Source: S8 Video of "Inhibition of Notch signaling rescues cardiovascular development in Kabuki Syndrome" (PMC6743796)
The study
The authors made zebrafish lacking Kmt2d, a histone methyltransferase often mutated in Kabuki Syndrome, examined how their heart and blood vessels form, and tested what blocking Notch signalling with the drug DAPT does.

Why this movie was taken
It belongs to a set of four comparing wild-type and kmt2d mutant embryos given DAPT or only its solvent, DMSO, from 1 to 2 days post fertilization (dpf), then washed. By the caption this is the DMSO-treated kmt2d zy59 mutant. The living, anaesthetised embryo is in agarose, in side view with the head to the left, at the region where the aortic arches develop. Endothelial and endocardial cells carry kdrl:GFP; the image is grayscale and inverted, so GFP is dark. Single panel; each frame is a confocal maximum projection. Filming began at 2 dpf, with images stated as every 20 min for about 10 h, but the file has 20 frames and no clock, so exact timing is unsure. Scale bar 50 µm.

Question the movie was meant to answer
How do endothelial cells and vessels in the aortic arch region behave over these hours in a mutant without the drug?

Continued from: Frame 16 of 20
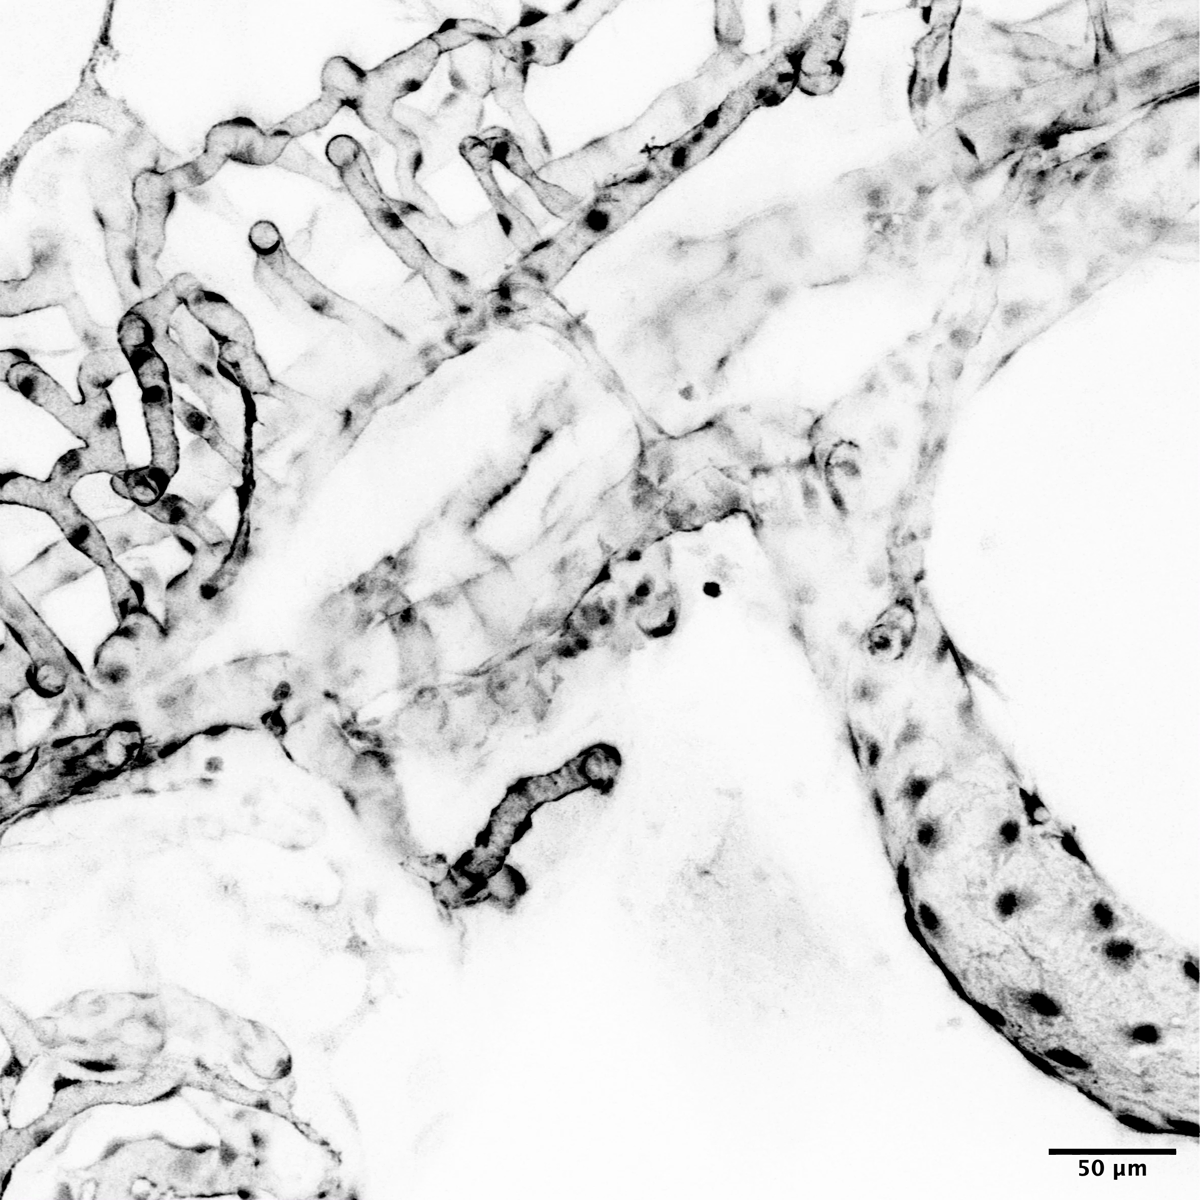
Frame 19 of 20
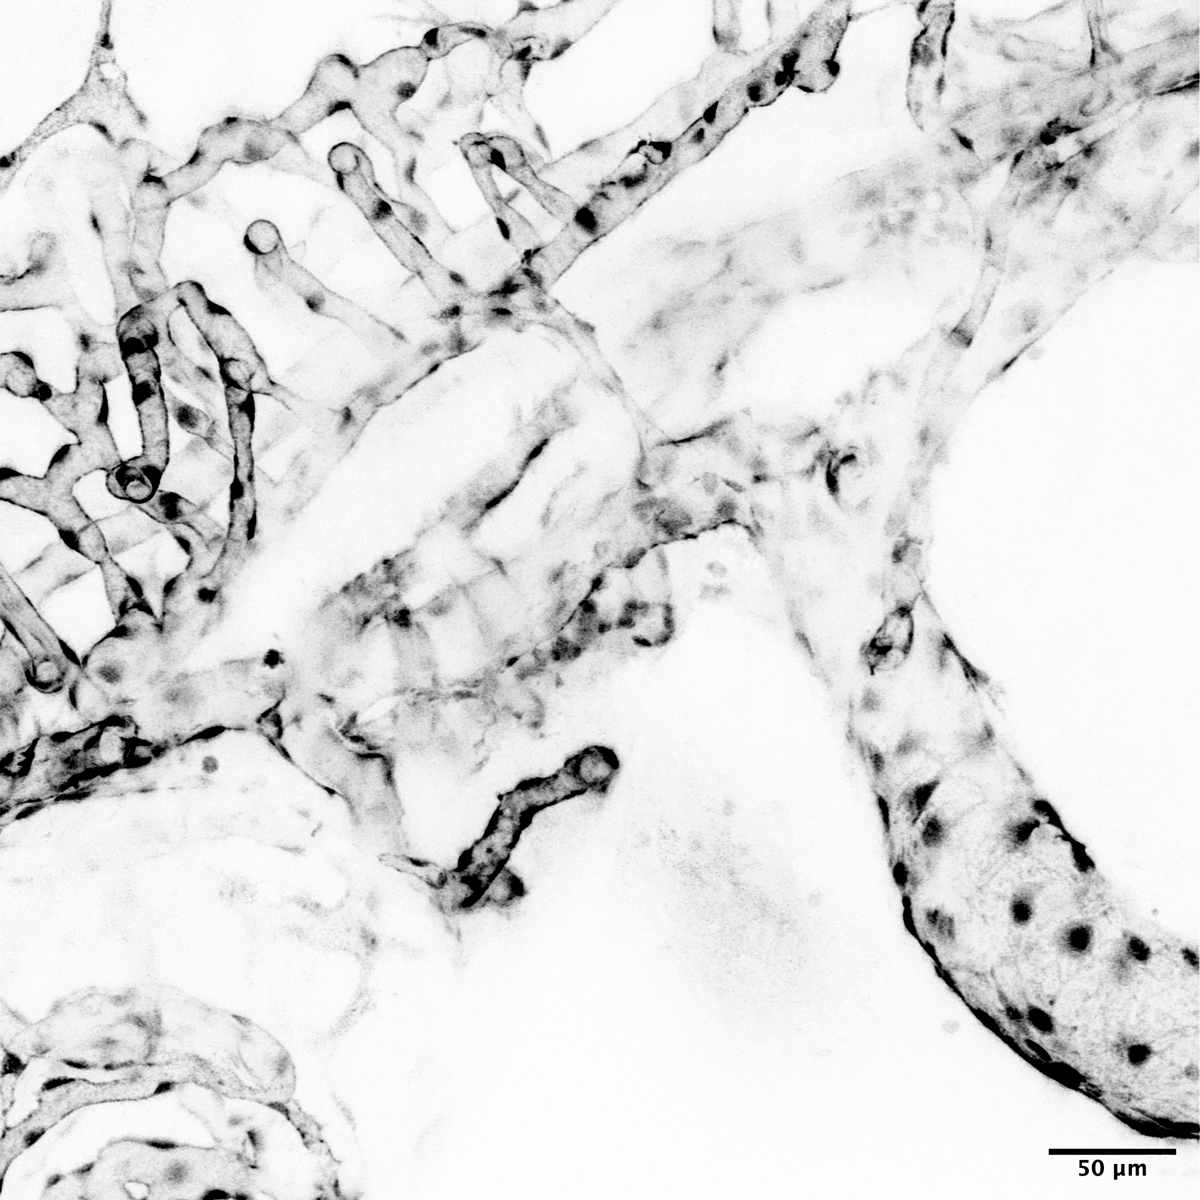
Endothelial cells in the hindbrain open a lumen along the whole strand. The pale slit runs its length within one frame and then widens to about 5-6 µm between walls, with nuclei along both sides and connections at both ends, so blood pressure may be inflating it, although flow is not visible here. This mutant can therefore carry head vessels from sprout to tube without DAPT.

At the root of the first-arch trunk, the dense cell's thin process grows to more than 30 µm and meets the trunk's front wall, so it may be a sprout making a new contact or a wall cell spreading along the trunk.

The arch cluster still yields no clear arch. Its remaining cup becomes angular and paler, and the short tube neither lengthens nor narrows overall. The very dense body beside the cluster is gone one frame after it appeared, which fits a detached or moving cell better than a resident one, but does not establish death.

In the cardinal vein, two posterior-edge cells close the gap between them and flatten into a nearly continuous dense band. An anterior nucleus fades and looks split, perhaps dividing or overlapping. The probing cell persists with shorter protrusions. At the dorsal junction, the ring's dense side thickens and its far wall becomes faint, weakening my reading of it as a stable vessel.

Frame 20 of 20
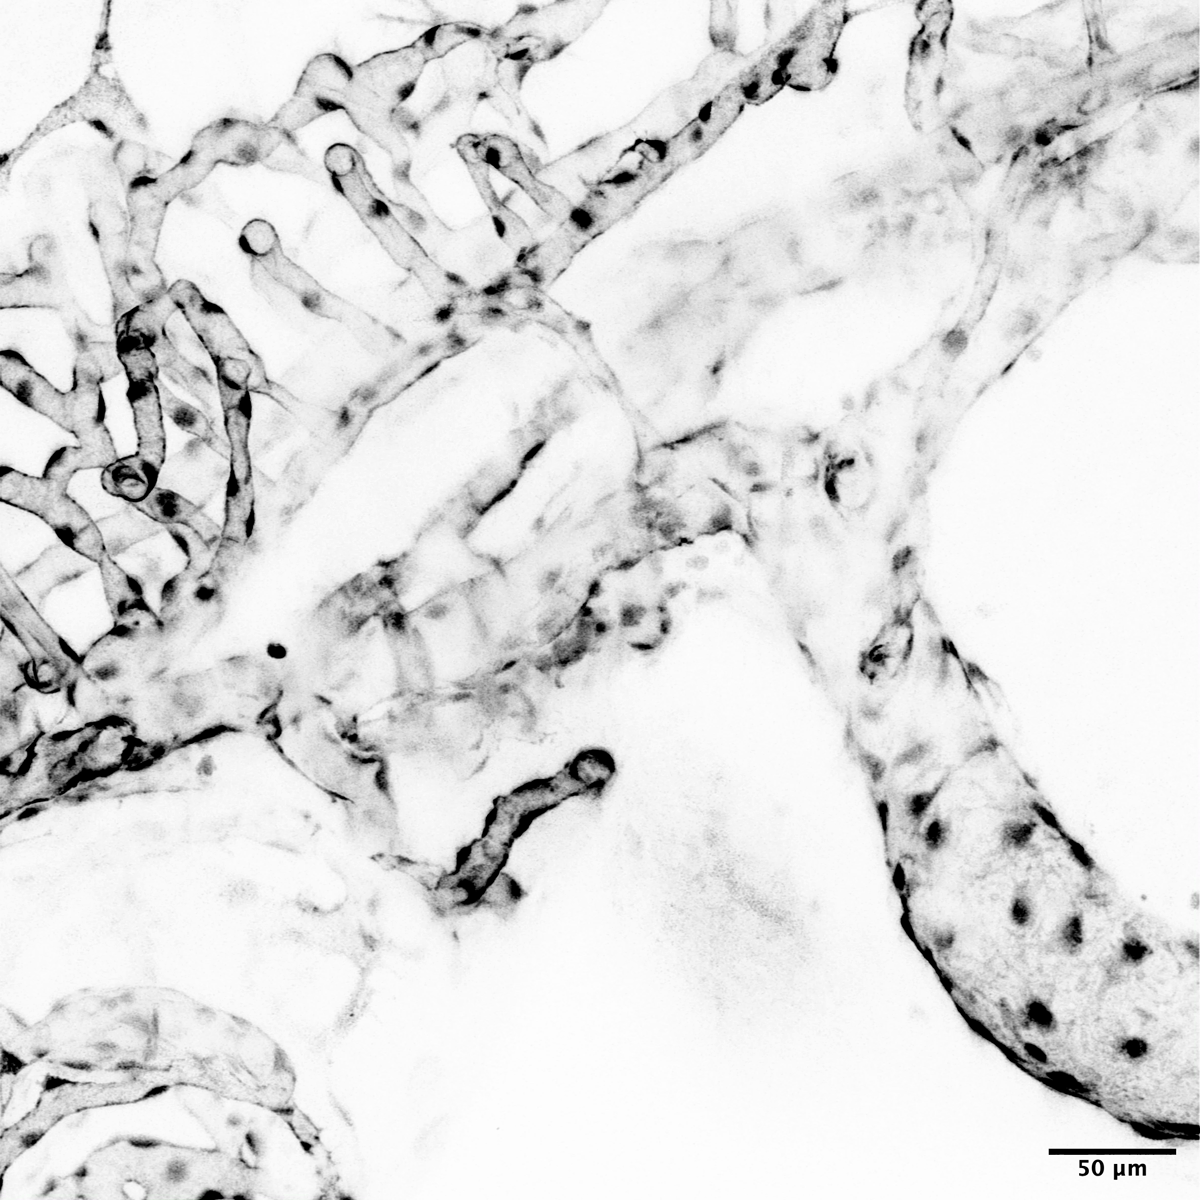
Endothelial cells in the vein's posterior edge settle into a smoother, flatter lining. The two dense cells that closed their gap stay aligned, while the neighbour touching them now sits apart, so contacts are still shifting within an intact wall. The anterior nucleus that looked split fades to one diffuse patch without two clear daughters, which weakens the division reading. The probing cell keeps its ventral protrusions but forms no new branch.

Where the anterior head vessel meets the arch region, an irregular dense cell shifts and becomes a compact, nearly spherical body. Because it also lay elsewhere along the vessel shortly before, it is probably another mobile cell, though rounding for division or death cannot be excluded with no later frame. The thin process along the front of the first-arch trunk now reads as a continuous line about 40 µm long.

The arch cluster's angular cup loosens into separate rounded profiles, and the short tube gains no length. The ring near the dorsal junction shows its far wall again, so the fading was probably fluctuation. To the end, this untreated mutant extends and opens head vessels and remodels its vein, yet shows no clear new arch tube here; whether that is a defect needs comparison with wild-type embryos of the same stage.

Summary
Endothelial cells build vessels by sprouting, joining neighbours and opening lumens, while established vessels remodel under flow. At 20 min per frame, the movie spans about 6 h from 2 dpf; if it truly covers 10 h, the interval is nearer 30 min and the times below grow by half.

In this mutant, the head endothelium completes the sequence. A spindle-shaped cell on the longitudinal hindbrain vein sprouts from about 25 µm (frame 1) to 50 µm (frame 4), reaches the vessel above by frame 11 (about 3.3 h), shows a first slit of lumen at frame 16 (5 h) and is a tube by frames 18–20 (about 6 h). A neighbouring cell with two processes opens both into tubes by frame 13. At the hindbrain's edge, a filopodia-bearing cell joins its neighbours (frame 13) and gains a paler, probably open interior (frame 16).

The probable common cardinal vein stays continuous, probably adds cells by division (frames 5–10) and widens from about 63 to 80 µm (frames 10–20). In the arch region, two rounded cups hang below the venous floor; the anterior one shrinks and disappears (frames 9–16) and the posterior one persists without becoming a tube. The short tube, probably the opercular artery, widens from about 11 to 14 µm, mostly by frame 8, and does not lengthen.

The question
Largely answered for this embryo. Without DAPT, mutant endothelial cells sprout, connect and form lumens in the head, and the vein remodels while staying intact. In the arch region, cells rearrange as cups and dense bodies, but no arch tube forms, and the short tube widens without extending. This argues against a general inability to sprout or lumenise and for a problem, or a delay, confined to the arches.

A companion DMSO embryo, wild type by its place in the set, already has four open, parallel arch tubes in its first frame and an opercular artery that loops back to the first arch. In other work, arches 5 and 6 are lumenised by 50 h (PMC10114070). The mutant therefore looks behind or defective. Embryo tilt and exact stage differ, and one embryo per group cannot separate delay from arrest or show a DAPT effect, so replicates are needed. Reporter signal also falls by about a fifth over the movie, so paling alone is weak evidence of an opening lumen.

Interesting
1. Dense bodies come and go in the arch cups, the vein pocket and the tissue below the anterior head vessel. Below the vessel, the cells arrive separately, differ in density and change place between frames (frames 5–12), so they are probably mobile rather than fragments of one cell. Whether those inside cups and pockets are the same kind is unclear; they may be blood or immune cells, phagocytes holding debris, or dying endothelium. Macrophage, blood-progenitor and apoptosis reporters could separate them.

2. The arch cups fail to become tubes while hindbrain sprouts in the same embryo do so within hours. I am fairly sure of the contrast but not of the cause: arch precursors may be too few or poorly differentiated, or may lack the flow that stabilises a lumen. Counting nkx2.5-lineage precursors, microangiography and wild-type siblings imaged at the same stage would test it.

3. A vein-edge cell keeps protrusions from frame 13 to frame 20 without forming a branch, whereas another cell, at the root of the first-arch trunk, extends a process of about 40 µm (frames 14–20) that meets the trunk. The first may lack a guidance cue or be migrating along the wall; the second may be a true sprout. Their fates are unknown. Single-cell photoconversion, a Notch reporter and longer imaging would help.

